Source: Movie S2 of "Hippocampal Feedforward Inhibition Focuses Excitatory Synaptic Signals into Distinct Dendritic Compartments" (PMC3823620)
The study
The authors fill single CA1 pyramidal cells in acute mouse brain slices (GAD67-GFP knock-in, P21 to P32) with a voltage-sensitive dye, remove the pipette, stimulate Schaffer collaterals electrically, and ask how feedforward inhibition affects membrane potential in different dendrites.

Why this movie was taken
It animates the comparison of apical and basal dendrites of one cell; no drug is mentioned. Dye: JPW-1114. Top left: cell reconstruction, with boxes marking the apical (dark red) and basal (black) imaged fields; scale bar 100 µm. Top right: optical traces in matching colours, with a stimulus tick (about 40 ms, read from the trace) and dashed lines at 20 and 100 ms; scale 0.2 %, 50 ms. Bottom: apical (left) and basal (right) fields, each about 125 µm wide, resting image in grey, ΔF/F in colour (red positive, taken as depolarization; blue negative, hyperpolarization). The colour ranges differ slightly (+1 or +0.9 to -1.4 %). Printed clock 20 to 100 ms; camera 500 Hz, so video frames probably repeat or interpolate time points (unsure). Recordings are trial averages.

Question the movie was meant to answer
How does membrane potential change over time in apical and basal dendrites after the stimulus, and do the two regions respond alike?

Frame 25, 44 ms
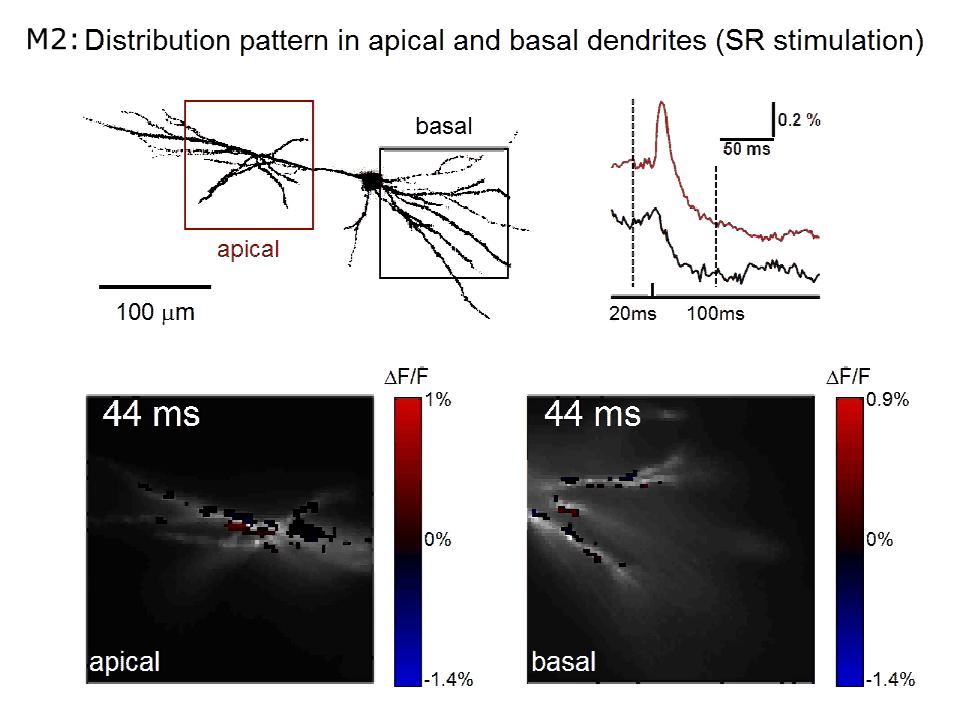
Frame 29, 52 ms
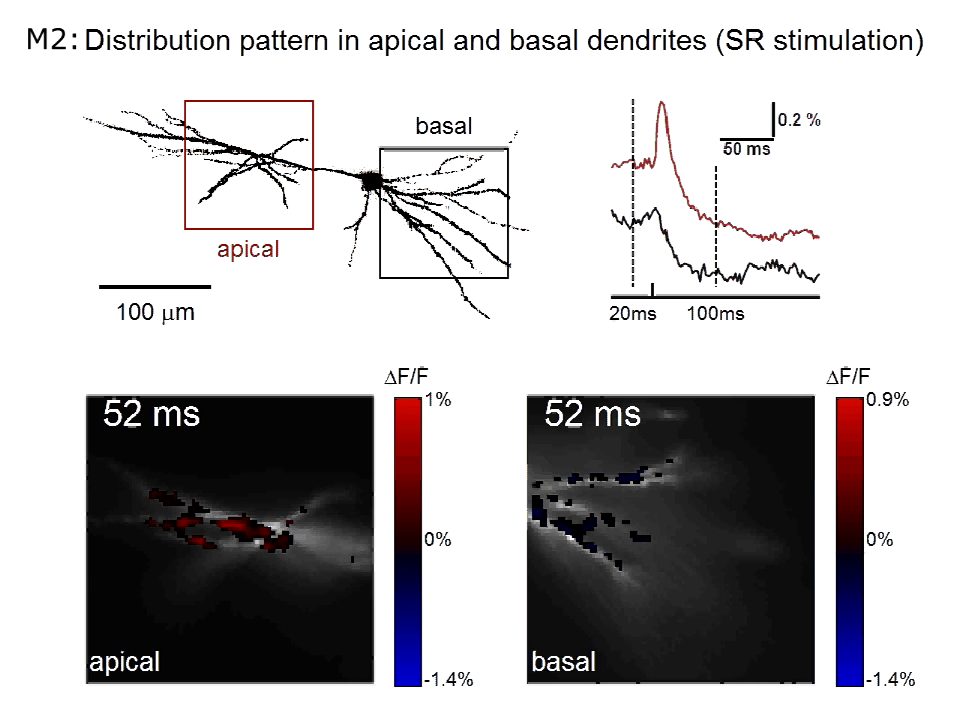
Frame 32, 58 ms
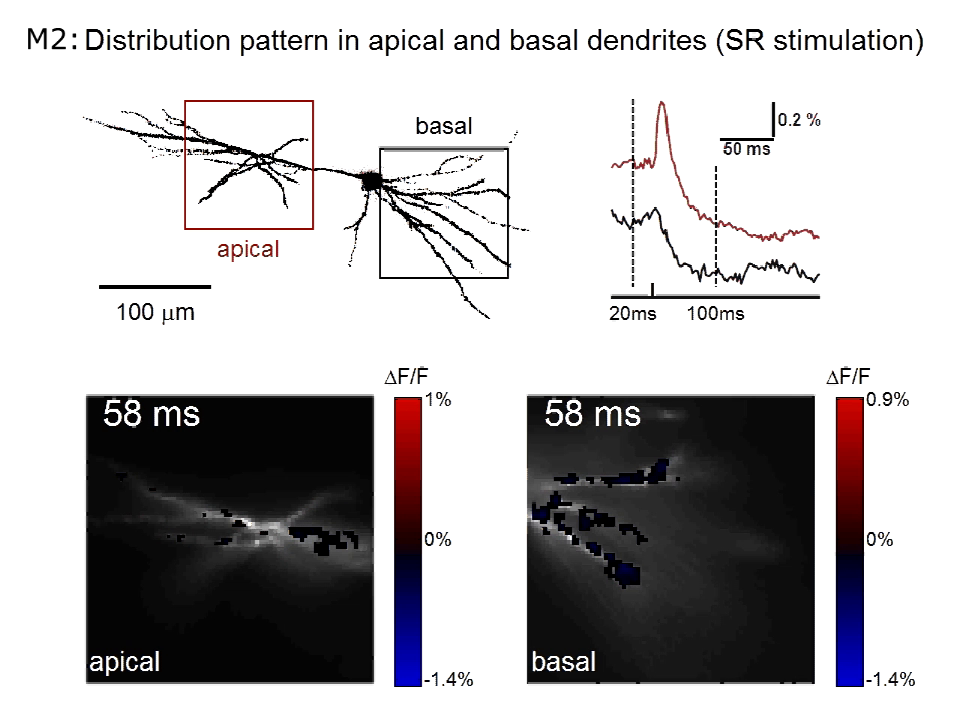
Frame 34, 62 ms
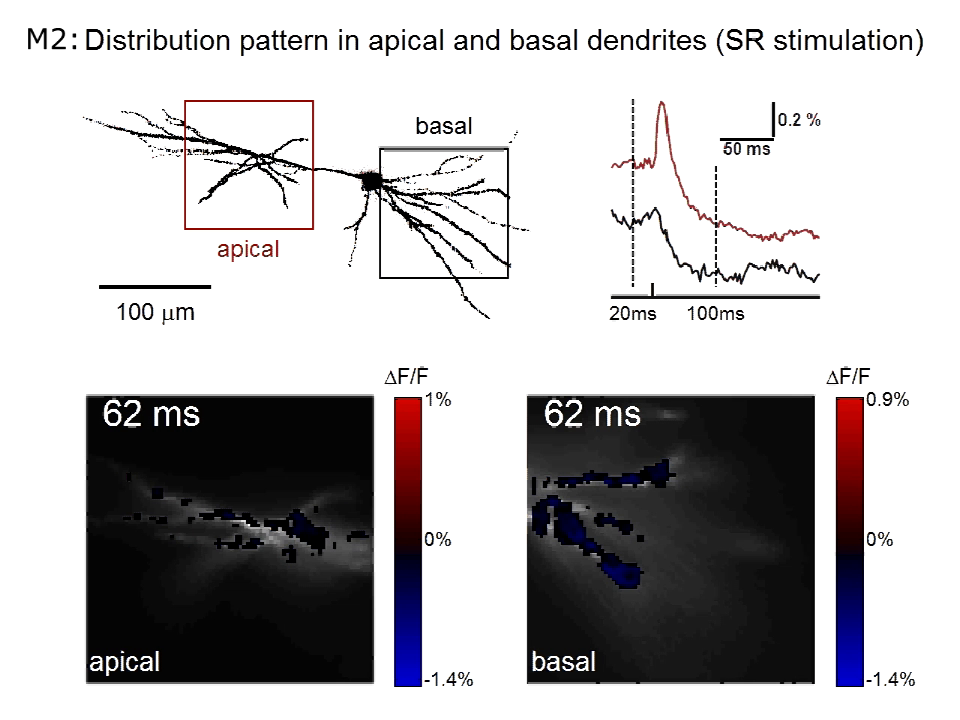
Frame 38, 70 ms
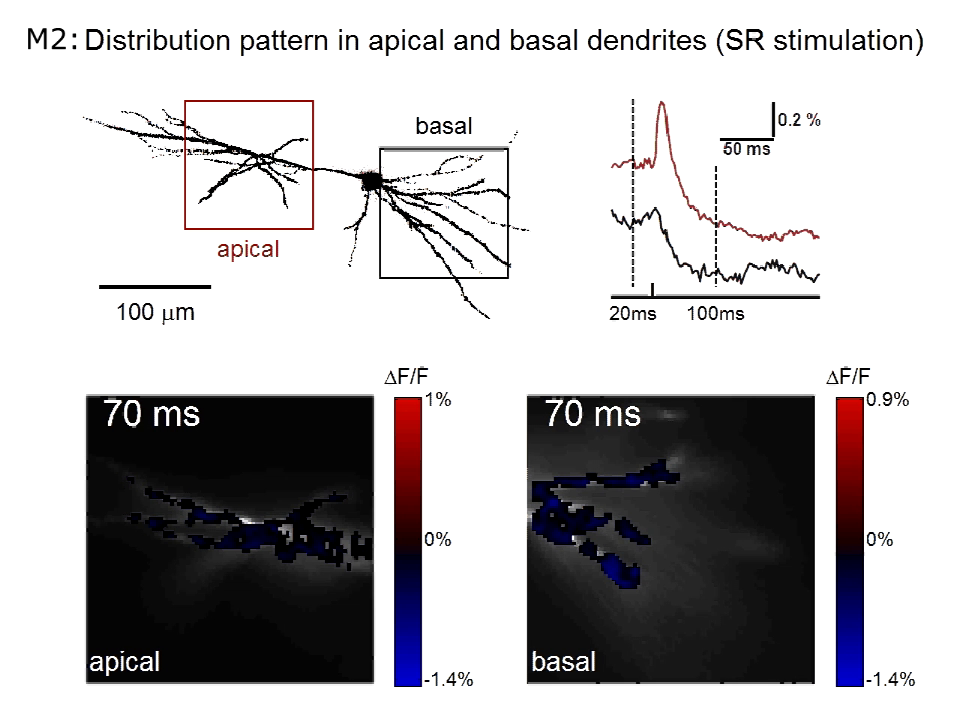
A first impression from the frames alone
Basal dendrites turn toward hyperpolarization while the apical EPSP is still near its peak. Seen: the basal trace starts down about 4 ms after the stimulus and is below baseline by 48 ms. At 52 to 54 ms, negative signal lies on several basal branches while the apical branch point is still clearly positive. The apical map turns clearly negative only at 62 ms. From other work: a 100 µm stretch of CA1 trunk is electrically short, so an unopposed apical EPSP should reach the soma and proximal basal dendrites with some attenuation. Inference: a conductance at the soma or basal dendrites probably absorbs the EPSP almost as soon as it begins, so excitation and inhibition are separated in space within a few milliseconds. The latency is at the fast end for disynaptic inhibition, so direct stimulation of interneuron axons is a serious alternative.

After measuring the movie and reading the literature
Basal dendrites go negative while apical stays positive
In the one neuron filmed, the lower (basal) dendrites swing toward inhibition while the upper (apical) dendrites are still strongly excited, which the authors already report as a main result and explain by fast feedforward inhibition.

In a CA1 pyramidal cell, a shock to the Schaffer collaterals excites the apical tree and recruits interneurons. The first reader saw basal dendrites turn toward hyperpolarization while the apical EPSP was still large. In the one cell filmed, that is real. The apical trace peaks at +0.344 % at 48 ms, about 9 ms after the stimulus, and is +0.224 % at 52 ms, when the basal trace is -0.094 %. The apical trace reaches zero only at 58 to 60 ms. Maps agree. The basal fall exceeds any pre-stimulus drift of equal duration from 46 ms, although the level is securely negative (z below -4) only at 52 ms.

What speaks against the wording: the basal trace first rises slightly (z 3 at 42 ms), so '4 ms' is a turning point, not an inhibitory latency. The near-soma lead within basal branches is brief. The two fields were probably imaged in separate sweeps.

The cause is untested in this cell. Elsewhere in the paper, 1 example cell shows bicuculline converting the basal hyperpolarization into depolarization (Fig 2C), and NBQX cuts IPSPs to about 20 % in 6 cells. Together with 22 of 27 inhibition-only basal regions in 8 cells, this favours feedforward inhibition. But no basal NBQX record is shown, so a directly evoked part in the first milliseconds remains possible; in PMC4271495, oriens still hyperpolarizes under glutamate block, at stronger currents. Five of 27 basal regions show an EPSP first, including ROI 8 of this cell. Somatic electrodes record an EPSP in 5 of 5 other cells, so the idea of a somatic conductance absorbing the EPSP is too strong. In S1, from a different cell, apical inhibition becomes visible 12 to 13 ms after the stimulus, later than the basal fall here; across cells this is only a hint.

The result is the paper's own. Fig 3A-B plots this cell region by region and cites this movie. The Discussion says feedforward inhibition reaches much of the tree before excitation spreads there, and that basket cells likely control the spread of apical EPSPs to basal dendrites. All figures and supplements were viewed. Movie S1 shows an apical field only, so it cannot test the basal claim.

Verdict: a correct reading of the movie, already reported and explained; the reader's stronger somatic-sink mechanism is only partly supported. The missing control is basal onset latency with and without glutamate block.

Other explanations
1) Directly stimulated interneuron axons contribute substantially to the earliest basal fall: 0.2 to 0.25. For: about 20 % NBQX-resistant IPSP (6 cells); in PMC4271495 radiatum stimulation under APV and CNQX still hyperpolarizes stratum oriens, at 100 to 900 uA. Against: 20 to 60 uA here, and placement chosen to avoid it. Missing test: NBQX on a basal field.
2) Drift, bleaching or noise as the cause of the whole fall: below 0.03 (drift null). About 0.4 that the exact 46 to 48 ms crossing is shifted by noise or the rising baseline.
3) Display artefact (threshold, slightly different colour ranges): below 0.05, since the traces show the same.
4) Attenuation of the EPSP with no inhibition: below 0.05; it cannot take the signal below baseline.

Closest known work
Nearest, opened: PMC3823620, the source: same observation and explanation, with bicuculline and NBQX. Left over as new: only the latency numbers measured here from one cell, which are not a finding.
PMC4271495 (opened in part): population dye imaging, radiatum stimulation; depolarized radiatum with net hyperpolarized oriens at 44 ms; same spatial split, but not single-cell; oriens hyperpolarization persists in APV and CNQX.
PMC4633480 (opened in part): model of basket and bistratified feedforward inhibition onto layer-specific domains, including basal dendrites; no recordings of this response in the passages read.
PMC6207578 (not opened; title and abstract opening only): dye imaging of CA1 signal spread with LTP; link to the group of the source's ref 13 is from memory.

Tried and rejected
Drift as the cause: rejected by z-scores and by the sliding-window null. A lasting near-soma lead within basal branches: not found. A first basal colour count included part of the colour bar, giving a constant offset; only its change was used, and a check used a corrected crop. A check's leftmost apical band has a constant offset near -0.05 and was ignored. Movie S1 for a basal repeat: apical field only.

